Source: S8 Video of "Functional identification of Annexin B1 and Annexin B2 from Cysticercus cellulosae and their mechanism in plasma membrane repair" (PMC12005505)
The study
The authors put the tapeworm annexin genes into cultured mouse C2C12 muscle cells, wound the plasma membrane of single live cells with a laser, and film what follows. Annexins are proteins that bind phospholipid membranes when calcium is present.

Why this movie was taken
It is the bright-field view of a cell transfected with the Annexin B2 plasmid (pCDNA3.1-His-B2), in medium with calcium. The cultures were kept in differentiation medium for three days after transfection. A 405 nm laser at 100% power was aimed at a circle 1–2 µm wide for 40 s; the dashed arrow should mark the injury site, as arrows do in the matching figure. FM1-43 dye was in the medium, but its fluorescence is shown in a separate movie; this single grey panel has no colour marker. Images are about 10 s apart with a 60× objective. The clock (min:s) runs from -00:30 to 06:00, with injury at 00:00. Scale bar 5 µm.

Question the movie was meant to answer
What happens to the shape and surface of an Annexin B2-transfected cell, at the targeted site and elsewhere, before and after laser injury?

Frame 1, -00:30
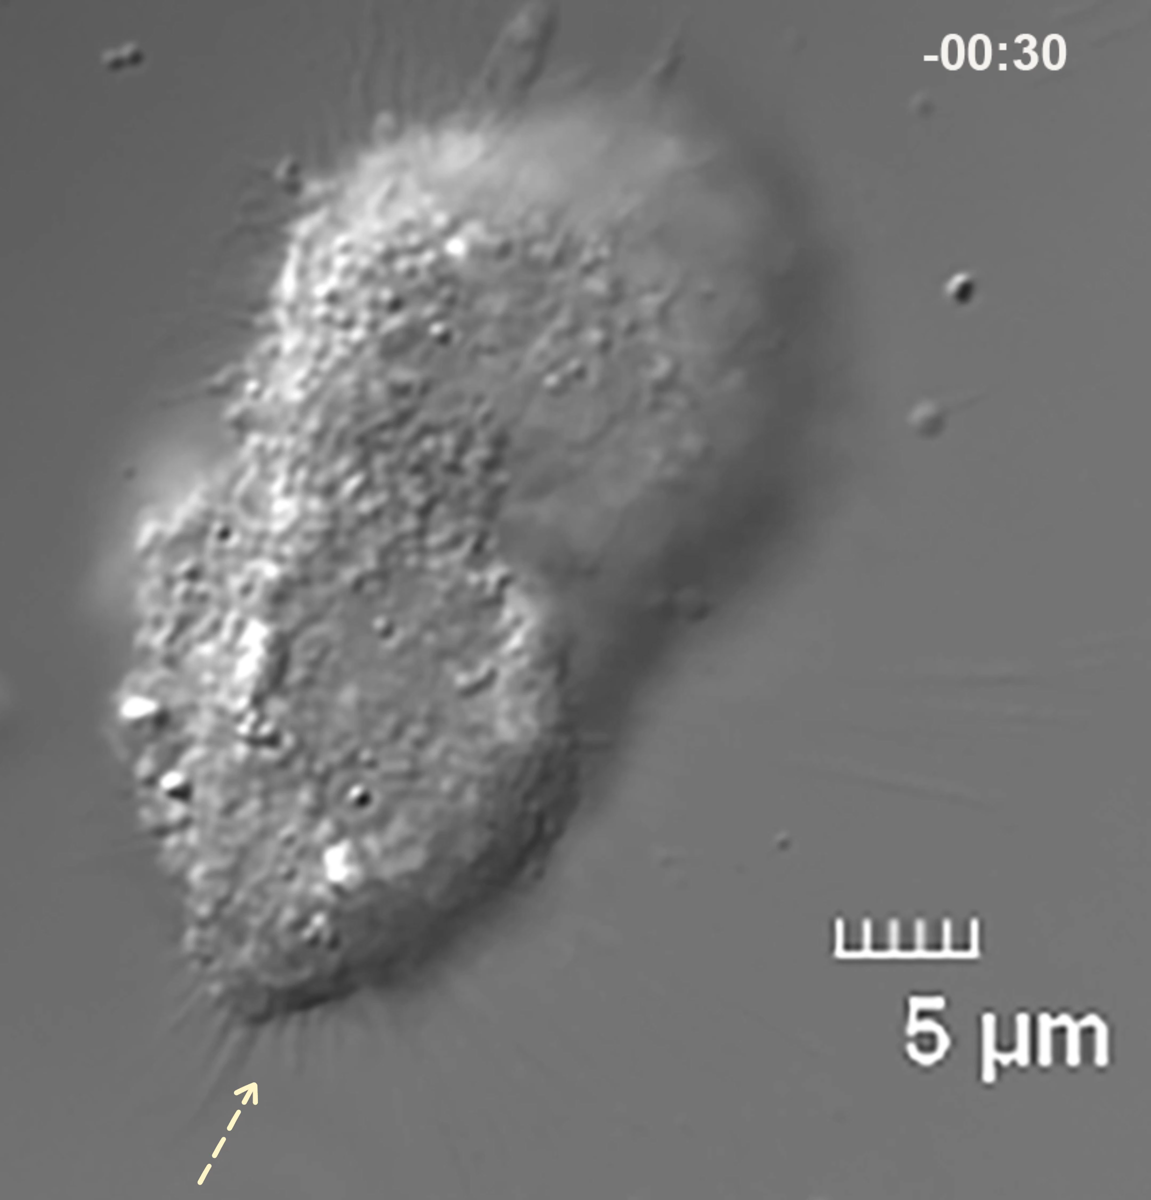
A C2C12 muscle cell given the tapeworm Annexin B2 plasmid sits intact before wounding, its plasma membrane still separating millimolar calcium outside from roughly 100 nM inside. A laser hole would let calcium rush in. In other cells, that influx drives annexins onto exposed phospholipid, where they help cap or pull together the torn edge, while cortical actin, vesicle fusion and membrane shedding also contribute. The experiment asks whether the parasite protein supports such a response; this view reports only shape and surface, not where Annexin B2 is or whether the membrane leaks.

The cell is thick and compact, with two lobes joined at a broad waist; these could also be two closely apposed cells, since no clear boundary separates them. Organelles and vesicles pack the cytoplasm as granules, with a few highly refractile bodies that may be lipid droplets or lysosomes. A smoother oval area in the lobe nearer the target is probably the nucleus. Fine fibres radiate from the margin, probably retraction fibres or filopodia holding a partly rounded cell to the dish. At the arrowed tip the edge is continuous, without an obvious bleb. A soft, out-of-focus bulge beside the waist may be a pre-existing protrusion, so later swelling there must be judged against it.

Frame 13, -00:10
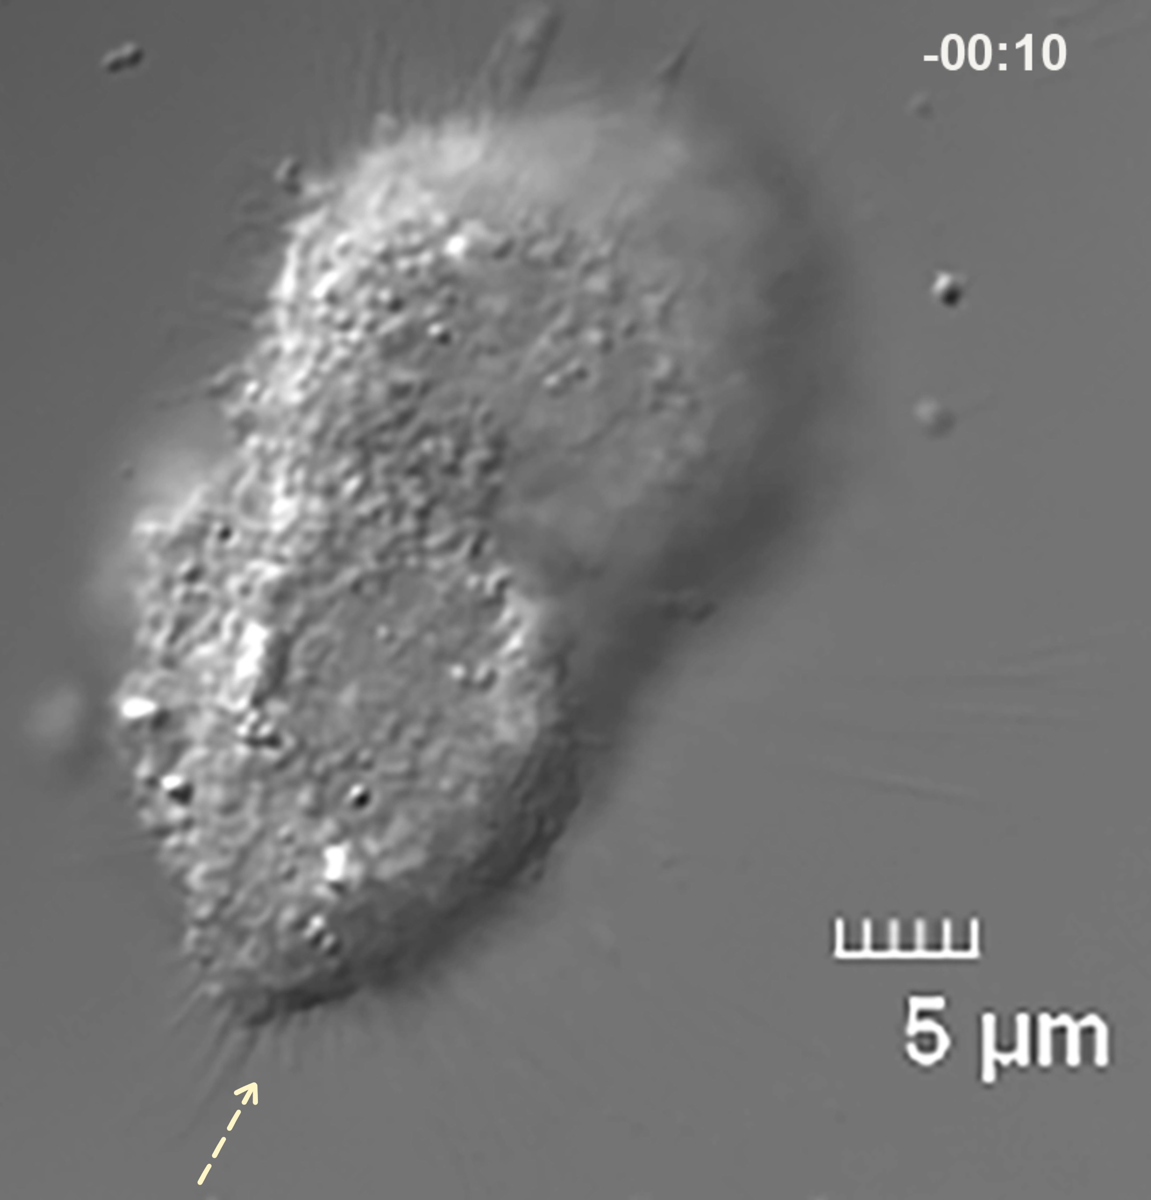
The cell holds a steady resting state over these 20 seconds: both lobes, the waist, the fibres at the margin and the arrowed tip keep their outlines, and no bleb forms. The soft bulge beside the waist also stays the same size, which supports reading it as a pre-existing feature rather than an active swelling.

Inside, only small organelles shift. A short rod-like body at the far side of the presumed nucleus now appears as separate granules, and a granule over the nuclear area has faded, probably by moving out of focus. That granule may therefore lie above or below the nucleus rather than in it. Such jostling fits ordinary diffusion and motor-driven transport in a living cytoplasm, though this view cannot tell them apart.

A blurred body now near the cell's side drifted in from the medium, so it should not be counted as a bleb or shed vesicle. This quiet baseline means that a sustained change after the laser would stand out.

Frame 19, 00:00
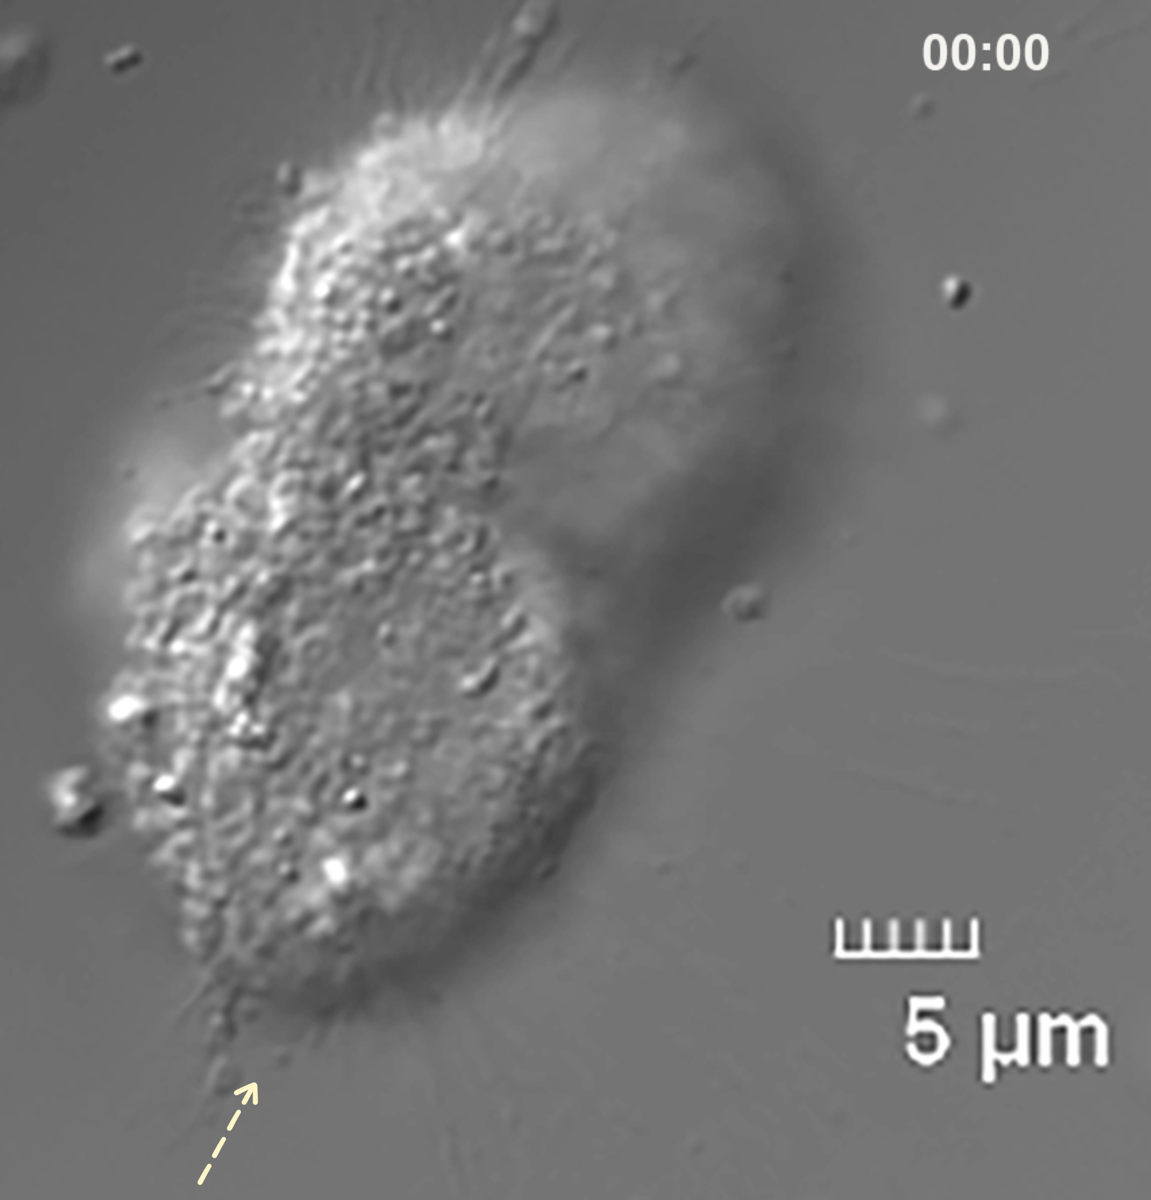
The cell's arrowed tip has reorganised at the nominal moment of injury, probably as an early response to the laser. Its sharp dark margin has softened, a pair of granules just inside is no longer distinct, and a short beaded strand now extends outward along the fibres at its corner. The strand could be membrane or cytoplasm drawn out or pushed through the wound, or a fibre newly in focus. No rounded bleb has formed there.

Both lobes have also stepped outward. The targeted lobe bulges further beside the waist, and the soft far margin of the other lobe advances by about 0.6 µm, with granules beneath it carried 0.2–0.3 µm outward. Swelling would fit ion and water entry through a hole. A focus shift probably adds to the step, since fibres changed in sharpness and even the pre-existing bulge looks wider, but it explains the sideways movement of granules less well. The change exceeds the earlier baseline, although the clock may not count the full 40 s of irradiation.

The two rounded bodies beside the cell probably drifted, rather than budded from it. Neither calcium entry nor Annexin B2 recruitment can be judged here.

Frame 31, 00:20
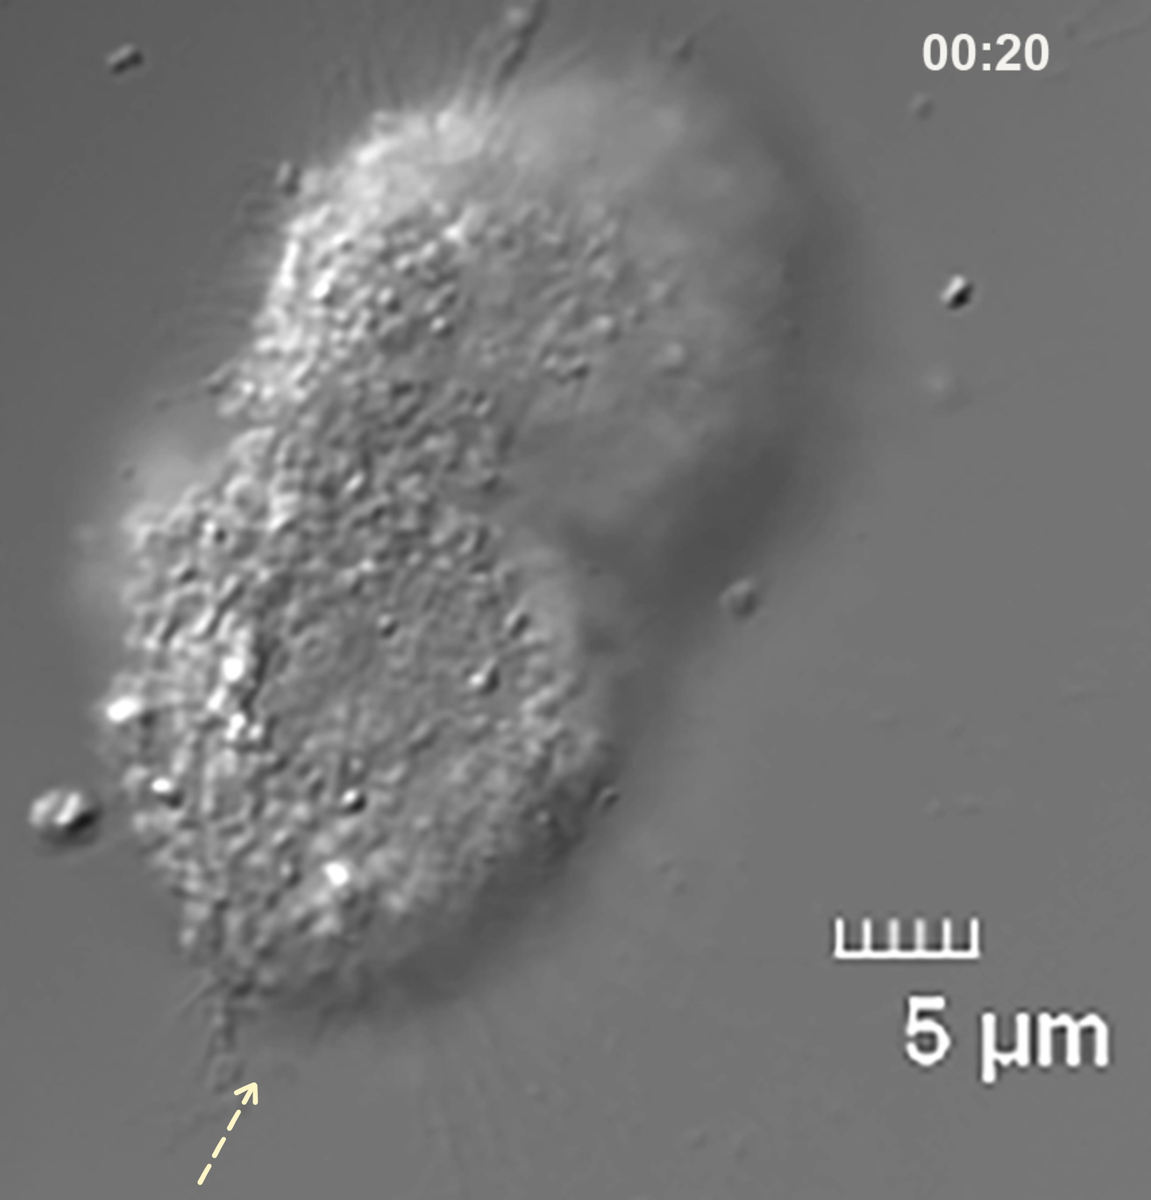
The wounded cell holds together in the first 20 seconds after injury while both lobes go on swelling. The targeted lobe's side facing away from the soft bulge reaches a further 0.2–0.4 µm out, and a smooth, granule-poor rim near the waist broadens. The other lobe's soft margin advances by about 0.4 µm, with its granules shifting outward too. Water following ions through a membrane hole could do this, as could local loosening of the membrane from cortical actin. Focus alone is a poorer explanation, because the pre-existing bulge now keeps its size.

At the arrowed tip, the beaded strand persists without clearly lengthening, which argues against continued outflow of cytoplasm. No bleb has formed there. Granules still shift individually, so the cytoplasm has not visibly set or emptied.

The refractile body beside the cell tumbles and moves away, supporting drift. An intact outline does not show resealing: a small hole could still be leaking, with or without annexin at its edge.

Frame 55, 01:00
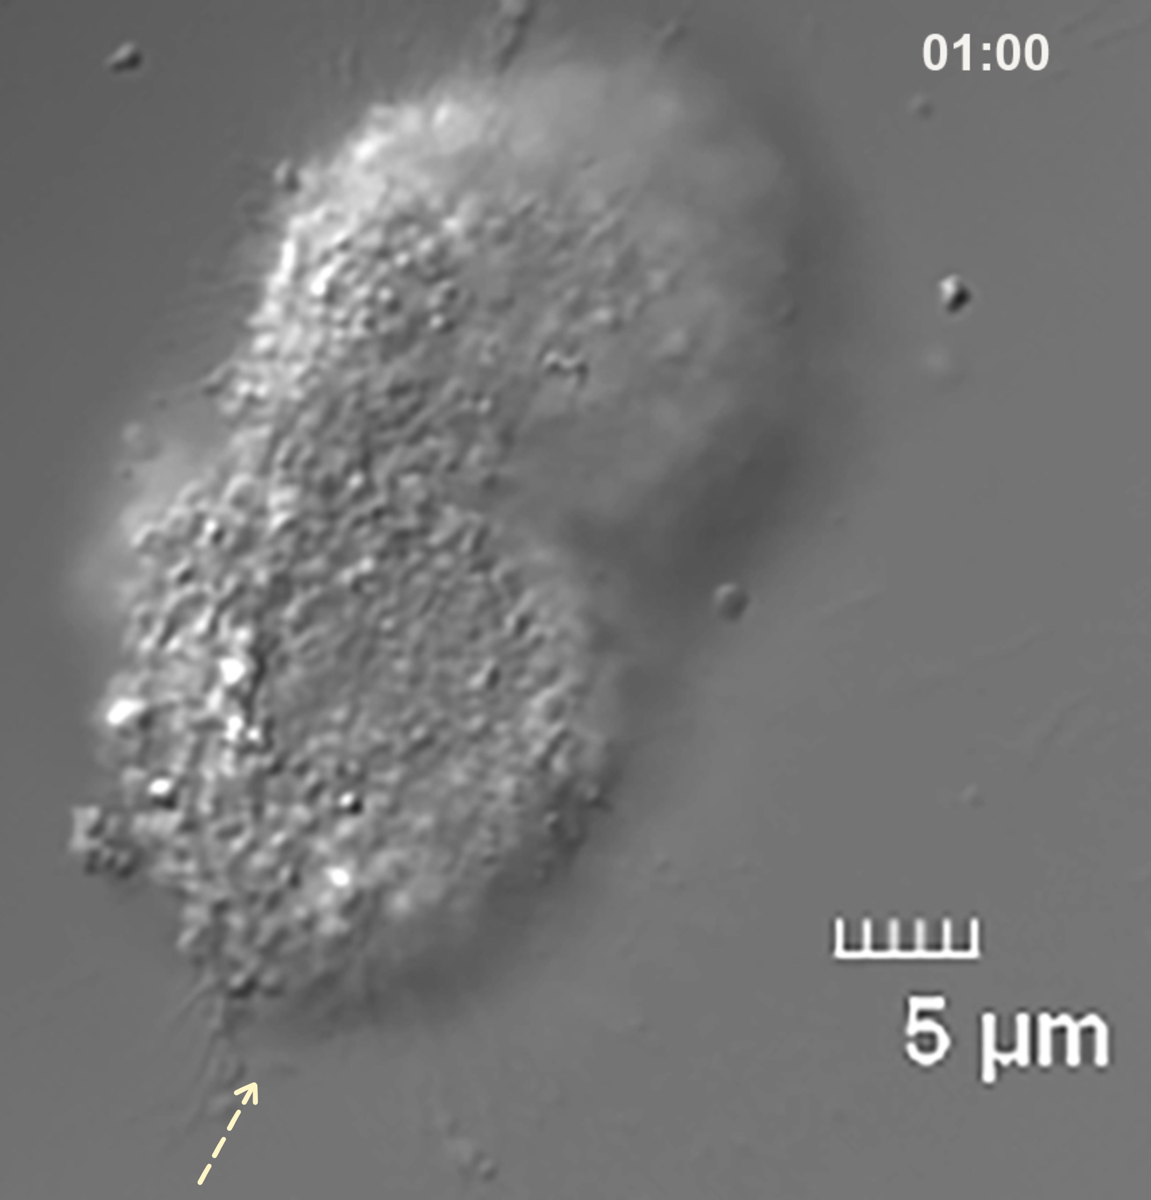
The wounded lobe's early swelling slows between 20 and 60 seconds, gaining only 0.1–0.3 µm at its waist-facing edge, while the other lobe keeps expanding. The soft margin of that lobe moves out by a further 0.4 µm or so, and its granules shift 0.2 µm or more the same way while the waist stays put. The targeted lobe may be limiting its volume through reduced leakage, cortical tension or ion pumping; the other lobe's cortex may yield more easily. None of this shows that the hole has closed.

At the arrowed tip there is still no bleb. The beaded strand becomes fainter, and from about 00:40 a compact dark granule stands out at the margin just above it, probably an organelle or membrane body arriving at the wound, or turning into focus. A tiny body first seen just beyond the tip moves off along the cell's underside. It could be a membrane fragment shed from the wound, but passing debris fits equally well because no detachment is visible.

A lumpy cluster appears against the lobe's far side by 00:30, where the refractile body had been drifting nearby, and then stays put. That body has probably tumbled and caught on the cell, although material extruded from the cell cannot be excluded.

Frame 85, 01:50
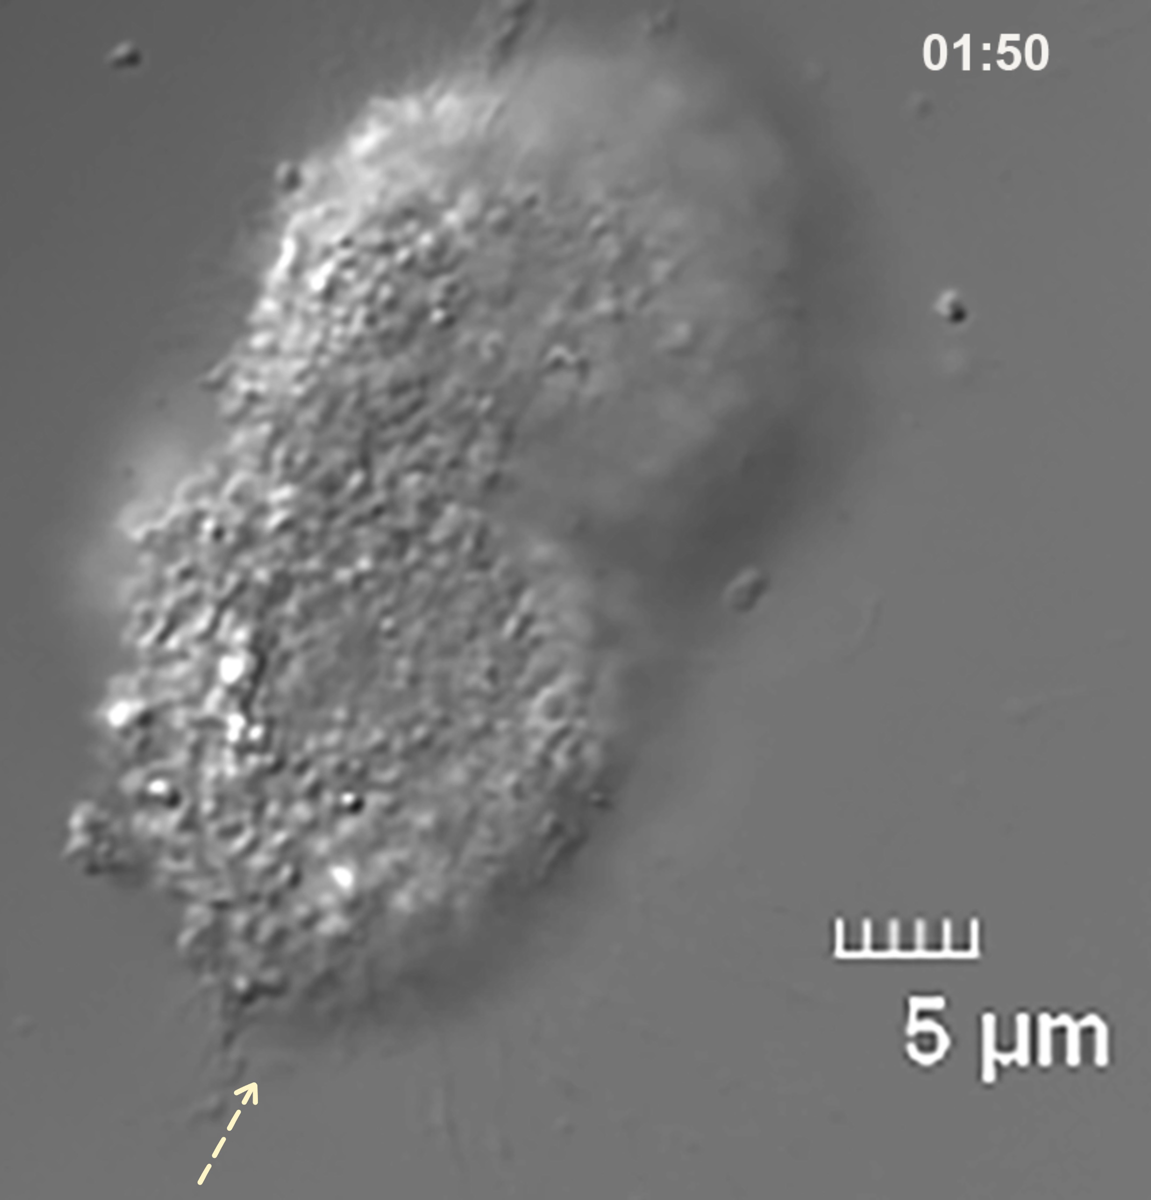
The wounded lobe reaches a near-steady size from 1:00 to 1:50, with no bleb, collapse or outflow at the arrowed tip, but the other lobe continues to swell. The targeted lobe, waist and pre-existing bulge keep nearly the same outlines. Resealing, a slow leak balanced by ion pumping and cortical tension, or a hole that was never large would all look like this in the targeted lobe.

In the untargeted lobe, the soft margin advances by another 0.4 µm or so. A small bent organelle and the granules around it keep nearly the same arrangement but are carried together about a quarter of a micrometre away from the waist. The cytoplasm is therefore not streaming toward the wound; it is being displaced outward as a body, which fits expansion of this lobe better than a change of focus. The smoother presumed nuclear area is a little easier to follow again, so focus probably contributed to its earlier blurring.

The lumpy cluster stays attached to the wounded lobe and changes shape slightly without growing, which argues against continuing extrusion there.

